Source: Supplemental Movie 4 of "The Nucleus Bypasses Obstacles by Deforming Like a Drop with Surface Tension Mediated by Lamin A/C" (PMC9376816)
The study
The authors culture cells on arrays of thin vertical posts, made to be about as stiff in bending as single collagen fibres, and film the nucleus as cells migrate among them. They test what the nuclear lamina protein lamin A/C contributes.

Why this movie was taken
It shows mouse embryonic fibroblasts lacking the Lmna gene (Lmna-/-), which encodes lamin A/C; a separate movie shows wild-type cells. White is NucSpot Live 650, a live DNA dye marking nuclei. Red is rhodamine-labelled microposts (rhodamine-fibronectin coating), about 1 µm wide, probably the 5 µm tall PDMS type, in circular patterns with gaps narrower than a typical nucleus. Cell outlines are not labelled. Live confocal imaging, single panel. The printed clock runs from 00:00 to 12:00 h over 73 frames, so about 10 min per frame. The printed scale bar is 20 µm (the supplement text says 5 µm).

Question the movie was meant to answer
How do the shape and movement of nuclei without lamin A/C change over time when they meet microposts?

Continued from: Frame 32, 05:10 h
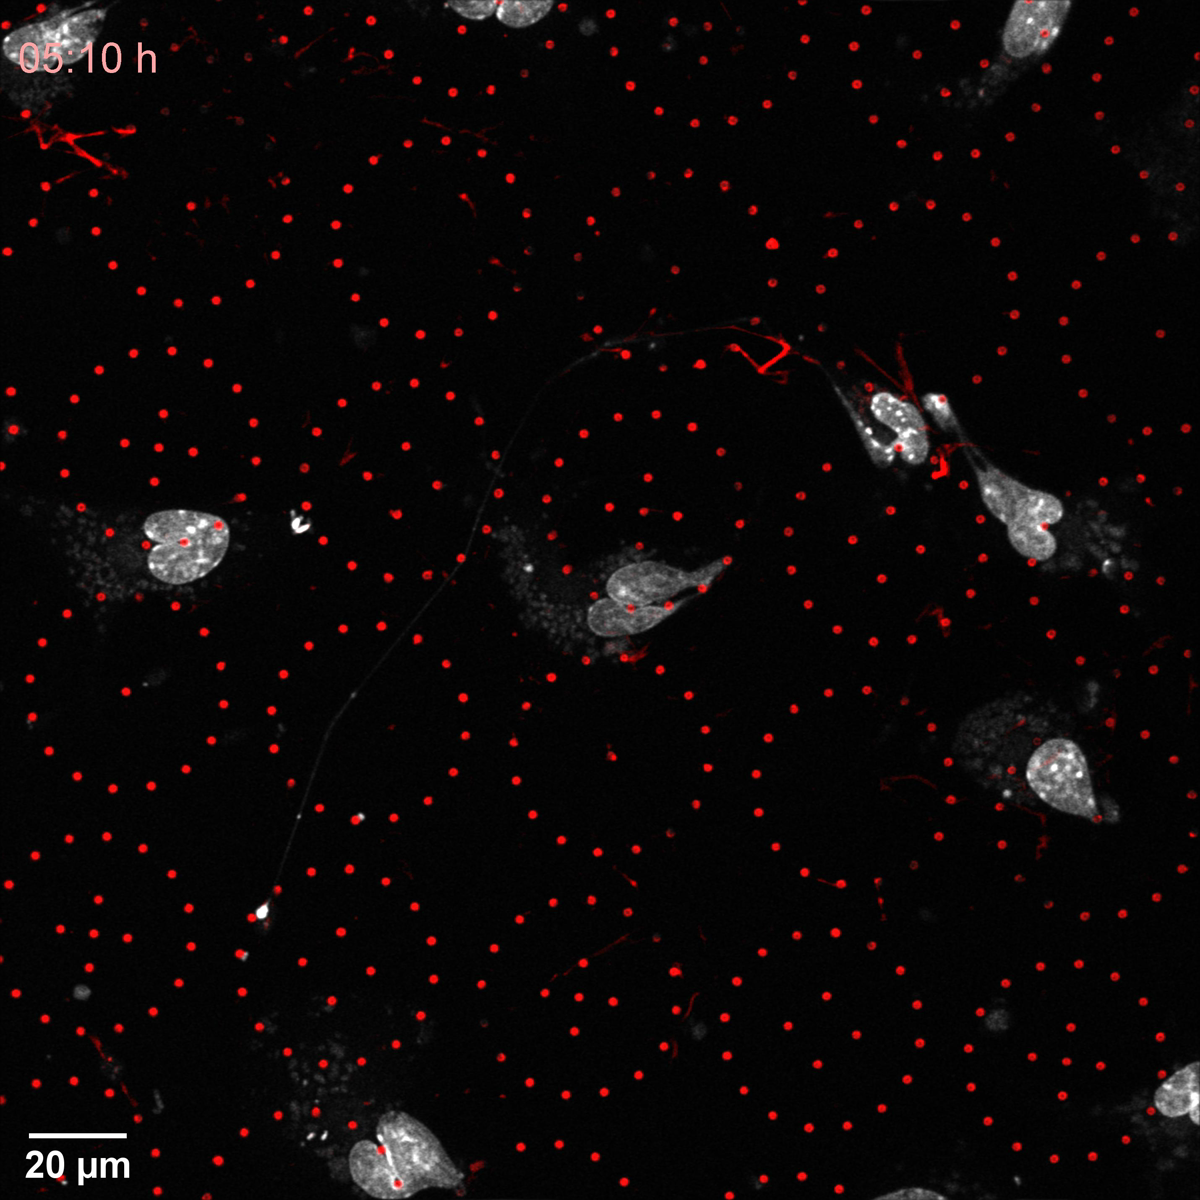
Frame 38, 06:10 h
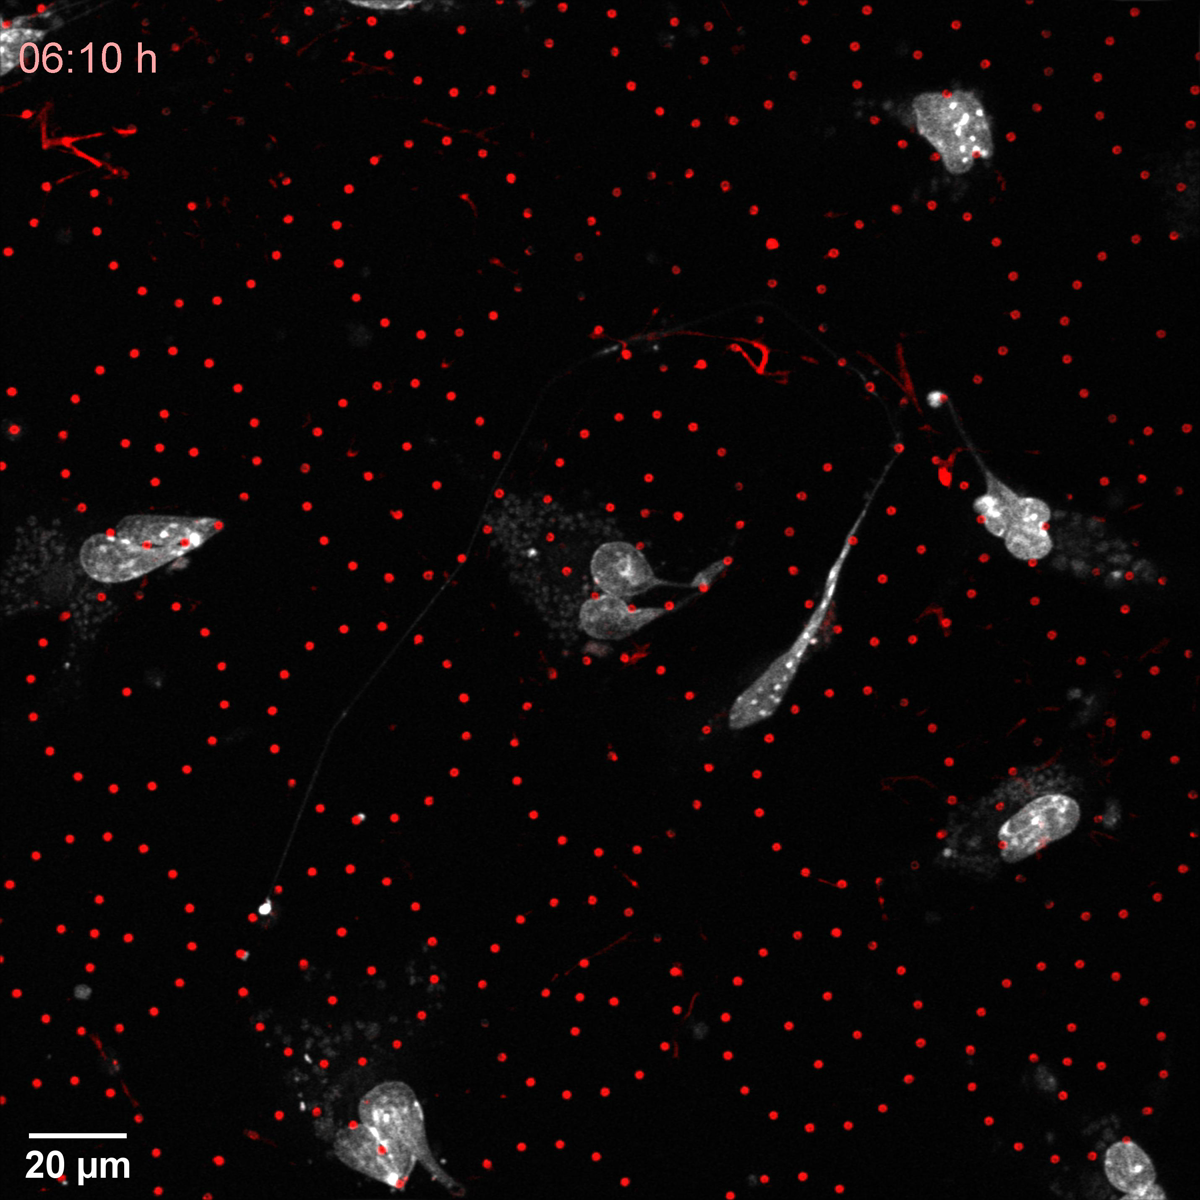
The thread-bearing fibroblast makes a sharp turn, and its nucleus unfolds and is hauled back among the posts, advancing about 60 µm. It opens from folds into a teardrop by 05:30, a spindle by 05:50, bends past posts at 06:00 and is now a club with a long thin neck and chromocentres strung along it. The thread bends sharply at one post and now spans roughly 240 µm. Its knot stays put and the older arc does not tighten, so that post probably bears much of the new pull and the added length is drawn from the nuclear body.

The trapped central nucleus necks down: its lobes round up as their links to the snagged tip thin to strands, as if contents drain from the caught part. The right nucleus does likewise, leaving a bead on a fine string while posts divide its body into several lobes. No link visibly breaks.

The right-edge nucleus frees its tip around 05:50 and recovers a smooth oval; the left unfolds but tapers to a held tip.

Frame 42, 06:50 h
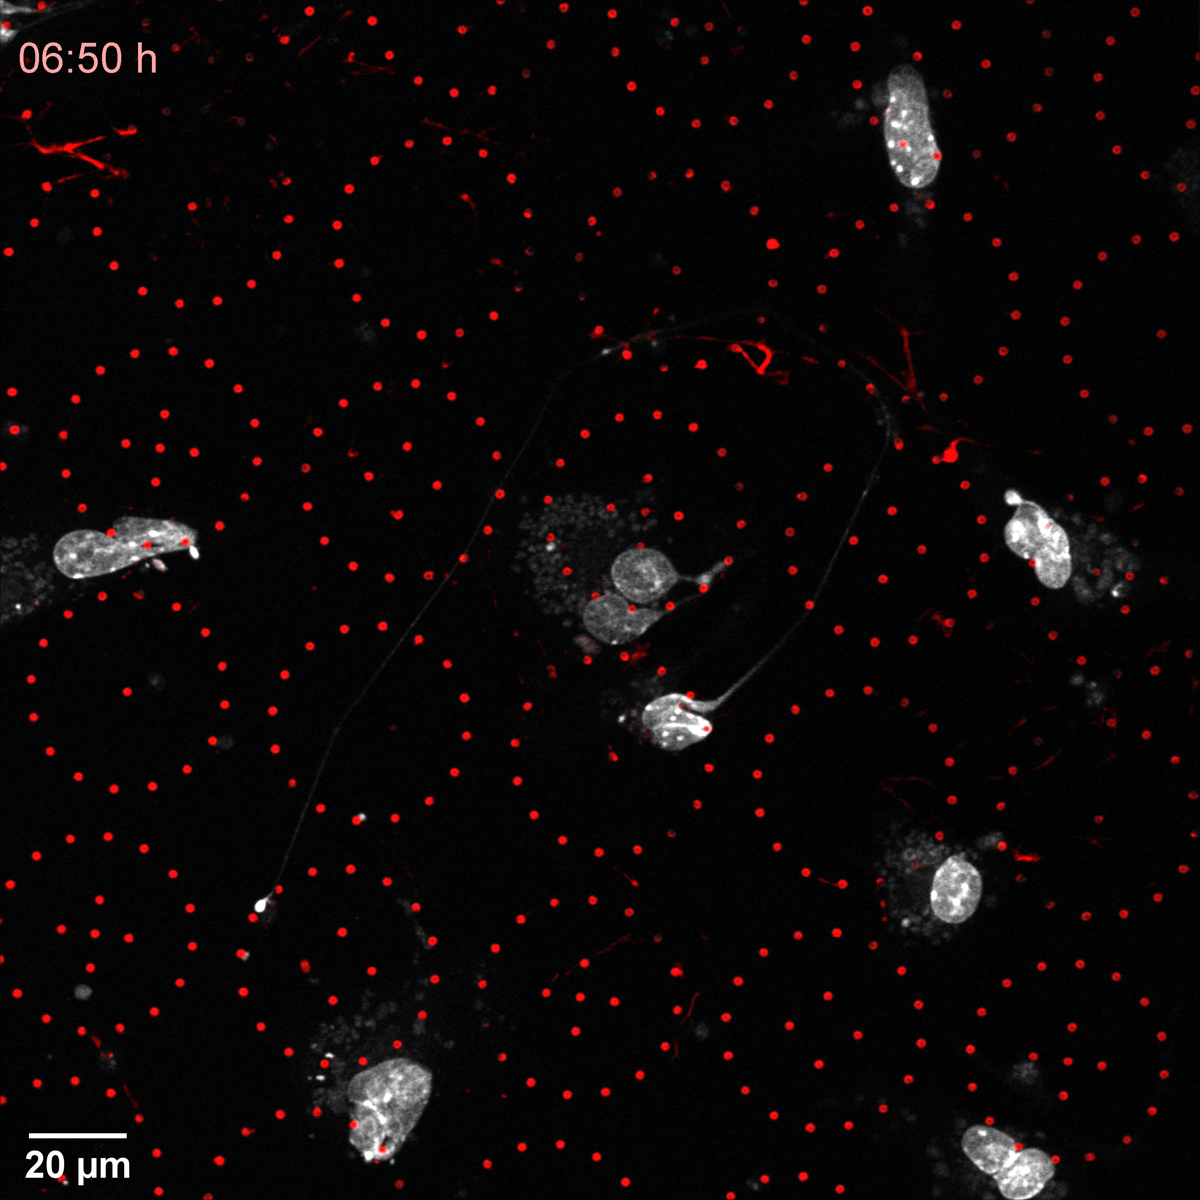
The Lmna-/- nuclei mostly recover now, as snagged tails let go and their contents return to the main body. The right nucleus ends its long two-point capture: its rear bead holds until 06:30, starts to pull free by 06:40, and by 06:50 has recoiled about 22 µm more, leaving a stub. The bead stayed attached throughout, so the fine string was a continuous, elastic link. Nearby fibronectin strands shift at the same time, so a cell adhesion probably released with it. A nucleus that has come in along the bottom edge likewise frees its long tail by 06:40 and absorbs it by 06:50.

The thread-bearing nucleus runs into posts by 06:20 and stalls. The chromocentres strung along its neck gather into a compact, folded body, so chromatin flows forward while the thread, now about 270 µm, remains unbroken. It eases slightly off its bend post and the old arc cuts inward, so that post no longer bears all the pull.

The right-edge nucleus travels about 20 µm, briefly becoming a teardrop at a post. The left nucleus frees its outer tip but stays caught at a nearer post; the small bright body against it was already a loose DNA-positive fragment beside it, not a new bleb. The central nucleus remains snagged.

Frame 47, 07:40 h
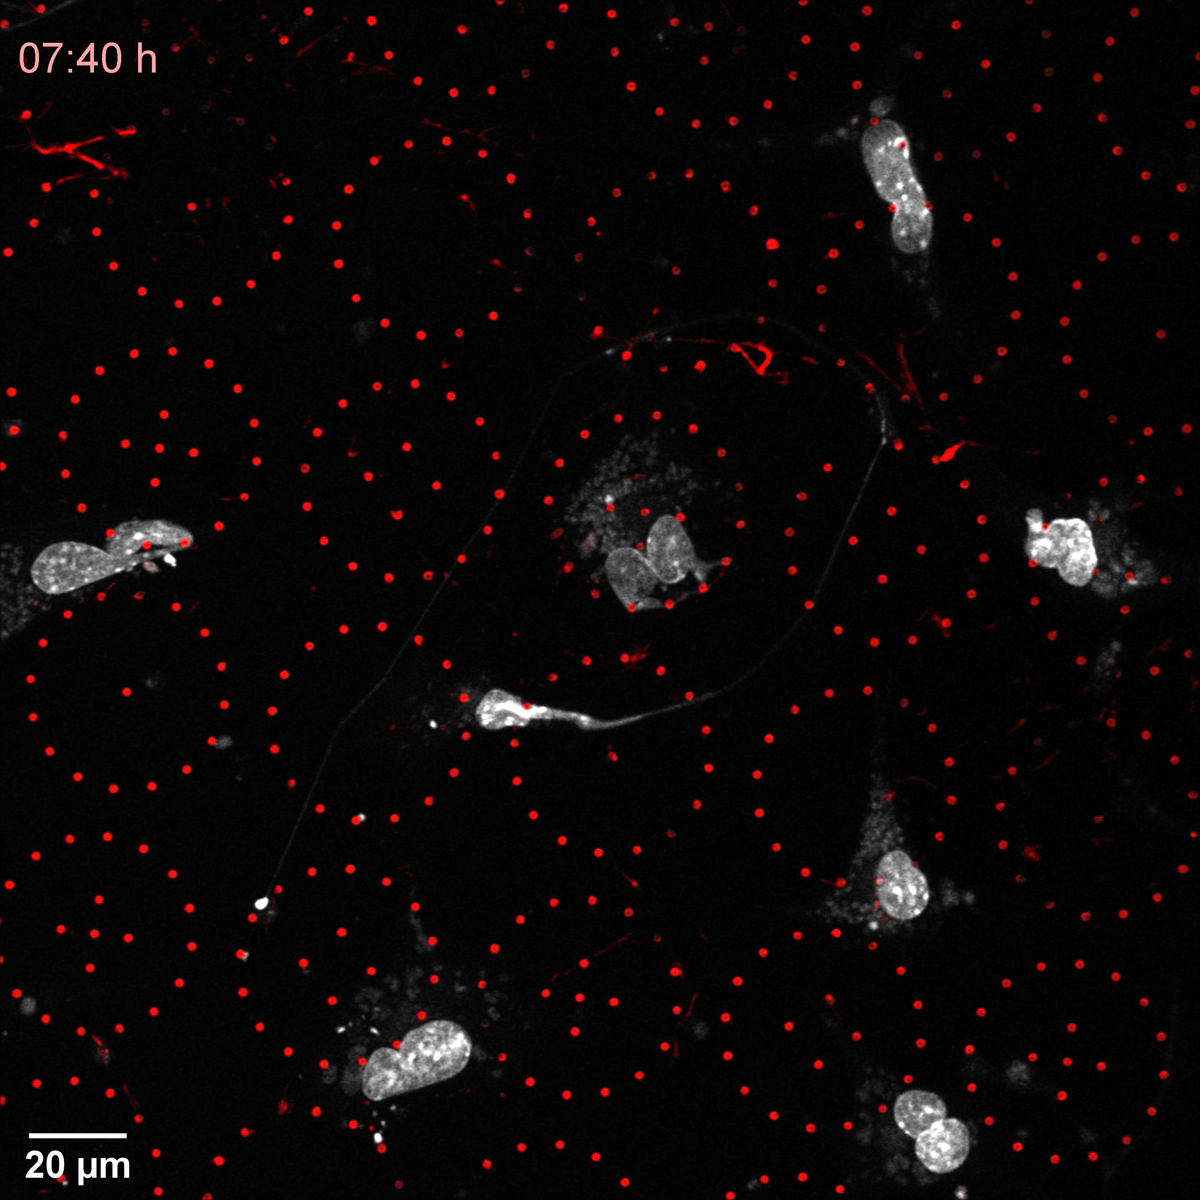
The thread-bearing fibroblast breaks its stall by sending its front out first. Faint granular dye, probably perinuclear cytoplasm or organelles, spreads ahead by 07:20, the nucleus narrows forward at 07:30 while two posts still hold its rear, and within the next 10 minutes it springs past them. It ends about 35 µm ahead as a club with a thick neck, its chromatin drawn out again. The unbroken thread now spans roughly 300 µm with a stationary knot, so new length again comes from the nuclear body.

A nucleus that entered at the upper edge, after the first upper nucleus had left, thins and squeezes between two posts, pinched into an hourglass. The bottom nucleus's rear tip recoils after 07:30 with no visible loss of chromatin: the bright DNA-positive spot left near its post already lay outside the tip at 07:10, so it is probably older debris rather than a torn-off fragment.

The central nucleus stays snagged, but its lobes swing back toward the holding posts as the granular cytoplasm shifts around them, suggesting the cell has redirected its pull. The right nucleus's stub shortens further.

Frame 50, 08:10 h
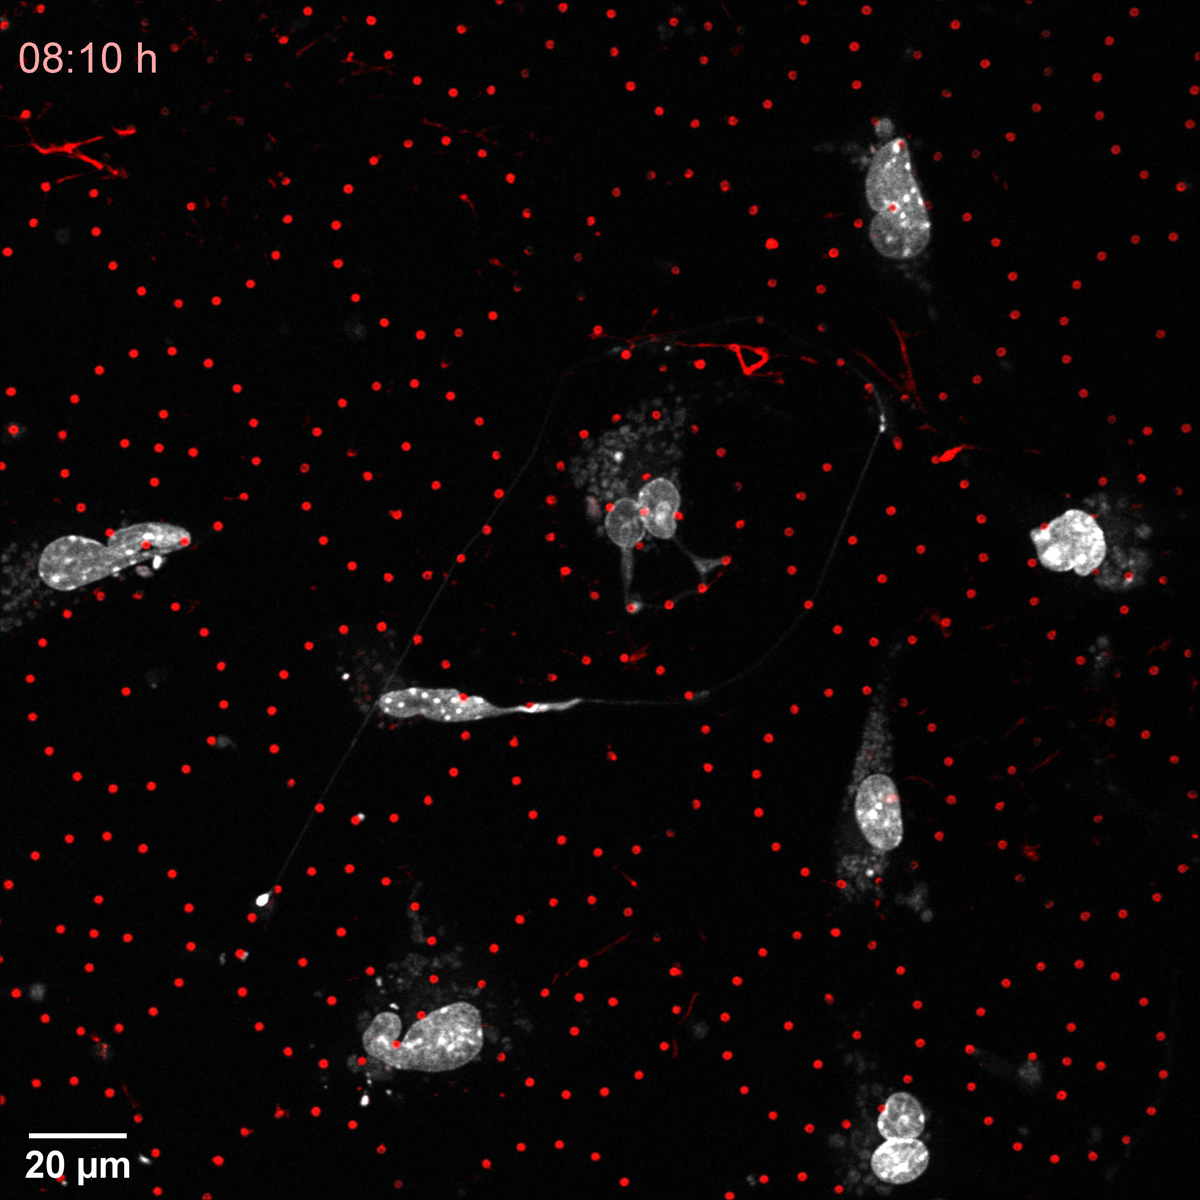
The central fibroblast reverses its pull again, dragging its nucleus off the posts and spending the caught part to do so. Its granular cytoplasm extends away from the holding posts, and both lobes follow by about 10 µm, shrinking and rounding around another post. The tapers behind them become two thin strands, still attached to faint DNA-positive material on the posts. This looks like tethering under tension, not release.

The thread-bearing nucleus advances about 20 µm, bending past a post at 07:50, then straightening into a spindle. Chromocentres gather in its body as the neck thins, and the thread behind it pulls straight to a post, so tension has probably risen. Its front now meets the older stretch of its own thread, nearly closing a loop; the knot stays put.

Elsewhere, the right nucleus absorbs its stub and the upper nucleus's hourglass waist widens, while the bottom nucleus hooks a lobe around a post. A smooth oval nucleus, the one first followed at the right edge and caught twice before, travels about 15 µm without a deep indentation, so meeting posts does not always end in capture.

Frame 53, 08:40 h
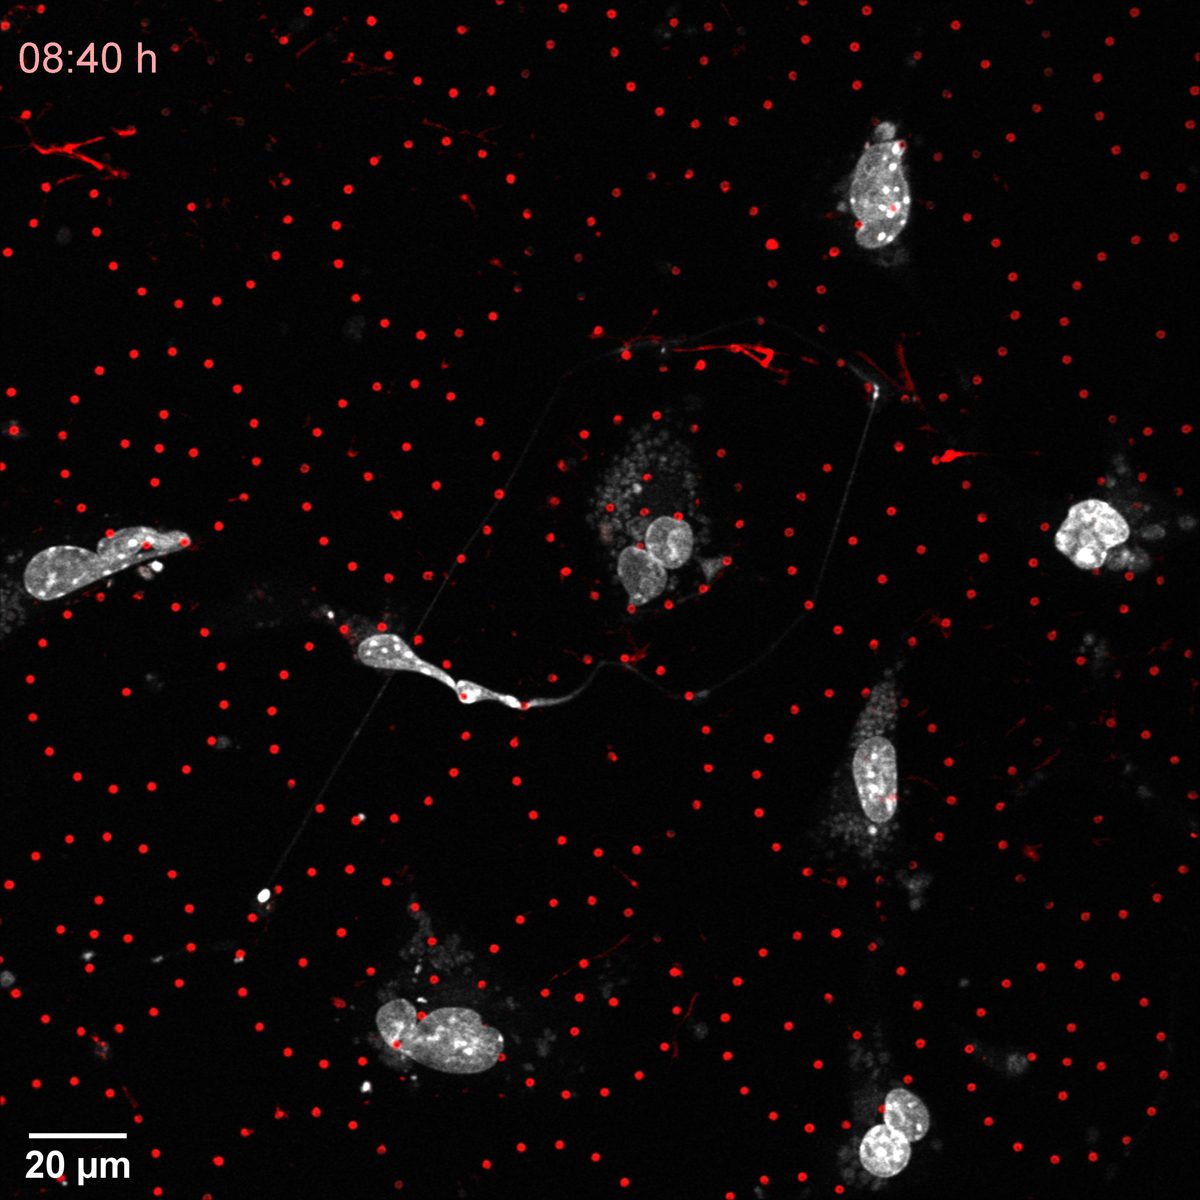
The thread-bearing fibroblast briefly loses ground, then tows its nucleus forward in a new direction. By 08:20 the nucleus recoils about 8 µm and becomes compact, with a post indenting it. It then stretches past two posts, which pinch its trailing half into beads, and ends about 12 µm ahead of its 08:10 position. Meanwhile the thread behind it is drawn sideways into a kink at another post, so something between the original holds now pulls on it, probably a new tail adhesion or a neighbouring cell. The nuclear front crosses its own older thread without visibly bending it.

The central cell eases its pull: one lobe returns about 10 µm to its post, and its strand shortens and widens into a broad taper as the lobe enlarges, so tethering is reversible. The other strand is no longer visible at 08:40, leaving a DNA-positive patch that may have broken off or still be joined by a link too faint to see.

The upper nucleus deepens its cleft at 08:30, then abruptly becomes a single body again.

